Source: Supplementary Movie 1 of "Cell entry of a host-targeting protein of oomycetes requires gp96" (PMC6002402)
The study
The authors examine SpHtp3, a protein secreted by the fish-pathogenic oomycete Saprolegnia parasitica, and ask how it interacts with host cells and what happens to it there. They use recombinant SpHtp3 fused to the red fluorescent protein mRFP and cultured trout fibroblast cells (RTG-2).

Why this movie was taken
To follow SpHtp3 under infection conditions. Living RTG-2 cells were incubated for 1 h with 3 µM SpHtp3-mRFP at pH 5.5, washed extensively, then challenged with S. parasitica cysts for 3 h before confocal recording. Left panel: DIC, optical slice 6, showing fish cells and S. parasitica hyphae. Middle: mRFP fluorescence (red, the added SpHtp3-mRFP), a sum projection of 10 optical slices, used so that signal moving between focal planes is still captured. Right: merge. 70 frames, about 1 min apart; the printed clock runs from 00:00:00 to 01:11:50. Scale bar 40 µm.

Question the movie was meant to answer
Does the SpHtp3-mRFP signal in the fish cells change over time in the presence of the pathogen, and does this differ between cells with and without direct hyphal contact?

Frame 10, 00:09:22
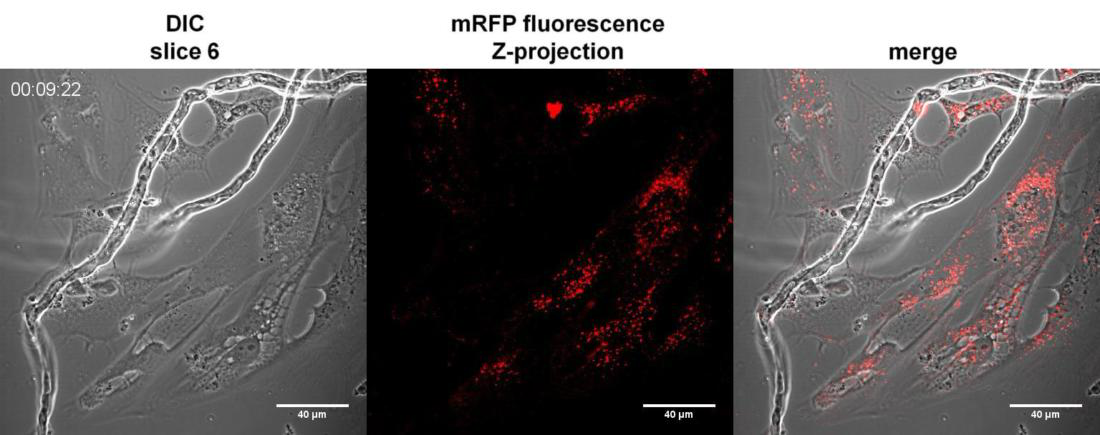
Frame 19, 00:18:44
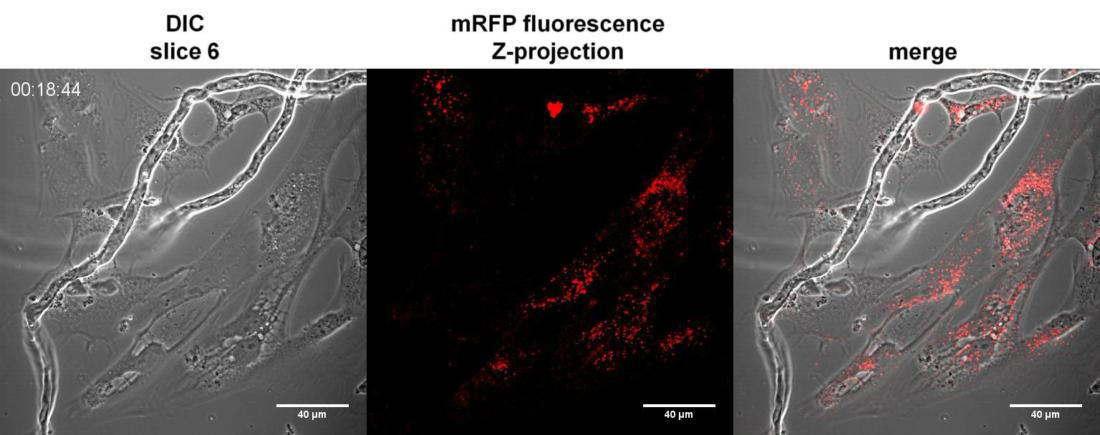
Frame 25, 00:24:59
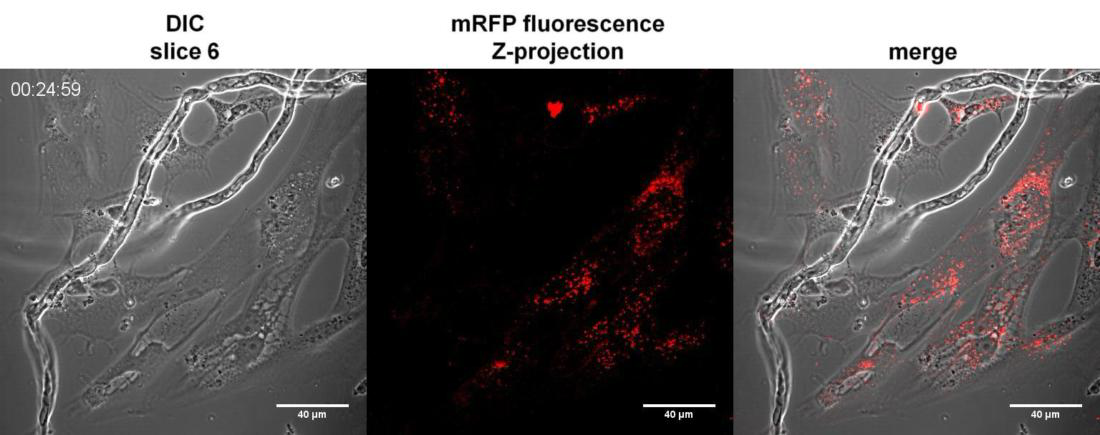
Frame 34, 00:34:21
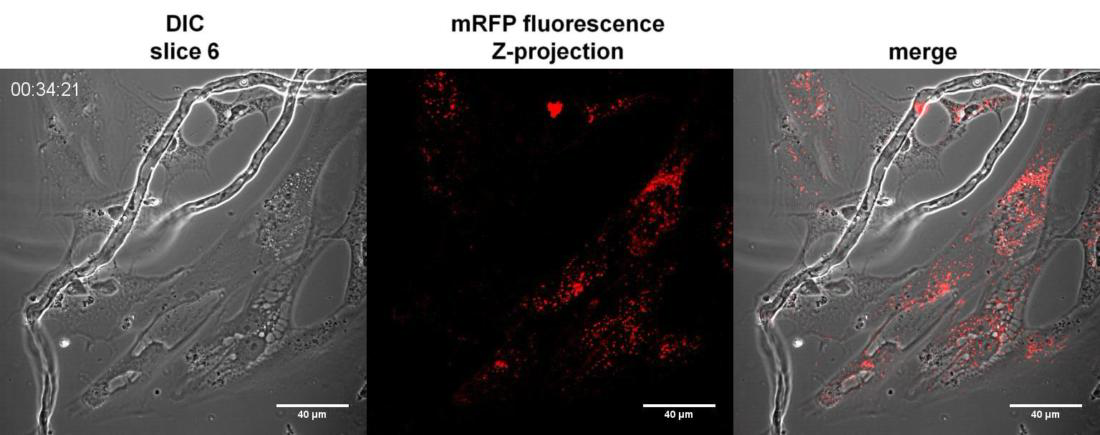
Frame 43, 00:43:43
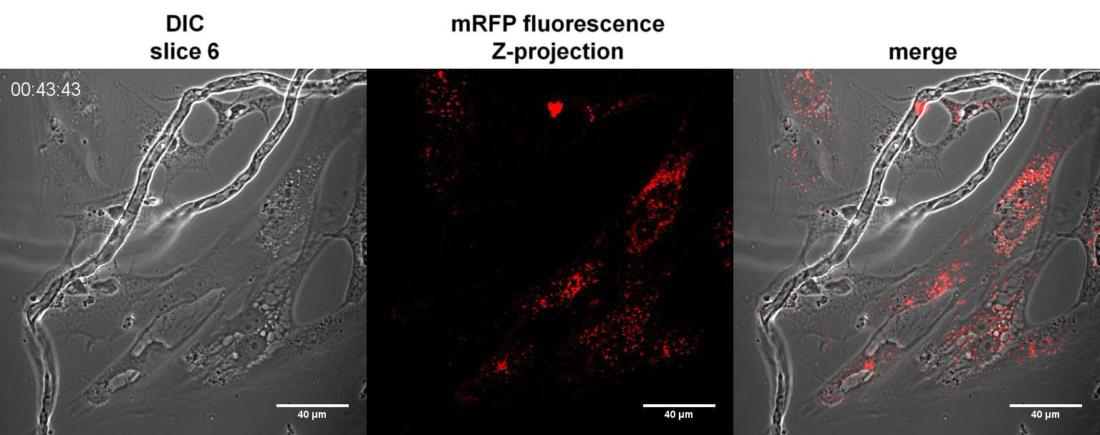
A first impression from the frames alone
A hypha-contacted fibroblast selectively loses its preloaded SpHtp3-mRFP without rupture or a visible cytosolic haze. Seen: puncta in the contacted cell thin out and fade to about 15% of the starting signal while its outline stays in place. Well-loaded cells under the same illumination keep about 65-85%. No diffuse cytosolic or nuclear gain, and no visible transfer into the hyphae, accompanies the loss. Established: red fluorescent proteins of this type tolerate acidic compartments, so acid quenching alone is a poor explanation. Inference: contact may make vesicles leaky, with released protein diluted below the display floor, or may drive degradation or export. Fading of many vesicles in parallel suits slow leakage or proteolysis better than synchronous bursting. The comparison rests mainly on one cell.

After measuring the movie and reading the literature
Fish cell touched by pathogen loses red protein
In one movie, a single trout cell pinned by the pathogen's filaments lost about nine-tenths of its stored red-tagged protein in 70 minutes while five untouched cell regions kept most of theirs; the authors already report this for the same cell, but no red glow is seen building up inside it.

What cannot be tested comes first: there is one movie, one fully visible contacted cell, no damage dye or inhibitor, and the display is clipped. The mechanism is therefore inferred.

The observation itself is real. A trout fibroblast already lying against a Saprolegnia hypha is crossed by a branch within six frames. Its preloaded red signal has a half-time of about 16 minutes and ends at 8% of the start, or 15% without background subtraction; five uncontacted regions end at 62-82%. An aggregate roughly ten micrometres away keeps 79-86%, so focus, bleaching or illumination does not explain the loss. Loss accelerates over the movie, with no sharp start at the crossing.

A second contacted cell at the top edge also darkens. I first took it as support, but closer viewing shows its body narrowing at the frame edge, so its vesicles may have left the view.

Both fading and disappearance occur. If vesicles only vanished one by one, survivors should stay bright; from frame 34 they are dimmer than random deletion predicts. Two of five control regions also dip slightly below their range once, so part of this is general fading. Uniform dimming alone fails too, because early counts fall too fast and a few puncta persist. The first reader's 'without rupture' is too strong: gross cell rupture is merely not seen, and some puncta drop abruptly.

No visible haze replaces the puncta. Footprint and nuclear signals both fall. A summed projection should retain protein spilled inside the cell, predicting 6-19 grey levels where 1-2 are seen. However, over 80% of background pixels are exactly zero, so a faint pool may be clipped away. Meanwhile the cell retracts and its probable nucleus gains contrast, consistent with the shrunken contacted cells of Figure 7a. I favour injury with leakage or expulsion, followed by loss or destruction, at about 45%; hidden cytosolic release and degradation inside vesicles remain open.

The main result is already published. Figure 7b boxes this cell, Figure 7c plots a 75% against 17% particle loss, and the movie legend mentions reduced red fluorescence. The authors infer release into the cytosol, shown in a separate SpHtp1 experiment and drawn in Figure 8; the supplement adds nothing on this time course. Candida hyphae are known to provoke lysosome exocytosis. What is left is a caveat: in this one cell, the movie shows loss of signal, not its arrival in the cytosol.

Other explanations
1. Release into the cytosol of an intact cell, hidden by dilution and display clipping (near the authors' model). For: SpHtp1 co-treatment raises cytosolic red (Fig. 7d,e); background is clipped. Against: displayed total falls to 8-15% and no diffuse rise. 22%.
2. Proteolysis or chemical loss inside intact vesicles. For: puncta dim in place. Against: red proteins of this class usually resist lysosomes (established knowledge); no inhibitor data. 20%.
3. Exocytosis of vesicle contents. For: Candida hyphae trigger lysosome exocytosis (PMC8755444). Against: gradual dimming of survivors. Counted inside the 45% (about 12 points); not separable here.
4. Acid quenching alone. Against: acid-tolerant fluorophore class (established knowledge). 5%.
5. Bleaching, focus, drift or hyphal shading. Against: neighbouring aggregate and other cells keep 0.62-0.86; all three segments fade. 3%.
6. Coincidental death of one poor cell. The movie alone cannot exclude it with one full contacted cell; the paper states n = 3 for Fig. 7b. 5%.

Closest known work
PMC6002402 (source, opened): same cell and same contact-selective loss. Left over here: total-intensity kinetics, mixed fading and disappearance, no visible cytosolic gain.
PMC8755444 (opened in passages): Candida hyphae and candidalysin damage epithelial membranes and trigger lysosome exocytosis. Same broad idea of hyphal injury acting on host vesicles; different pathogen, cell and readout.
PMC12898019 (search opening only): review of pathogen-induced lysosomal leakage, fungi included.
PMC12217163 (search opening only): endosomal damage and incomplete cargo release from nanoparticles; no infection.

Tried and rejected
Bleaching, focus, saturation, repeated frames. Transfer into hyphae: no gain. Wave from the crossing: half-times 24-29 min, no order. All-or-none deletion alone and uniform dimming alone: both misfit, with crowding and video compression limiting single-vesicle claims. Second cell as a clean replicate: rejected after closer viewing. Faint left contact sites: rejected, since a dim control patch loses as much. Exclusion of hidden haze: rejected, since background is clipped.

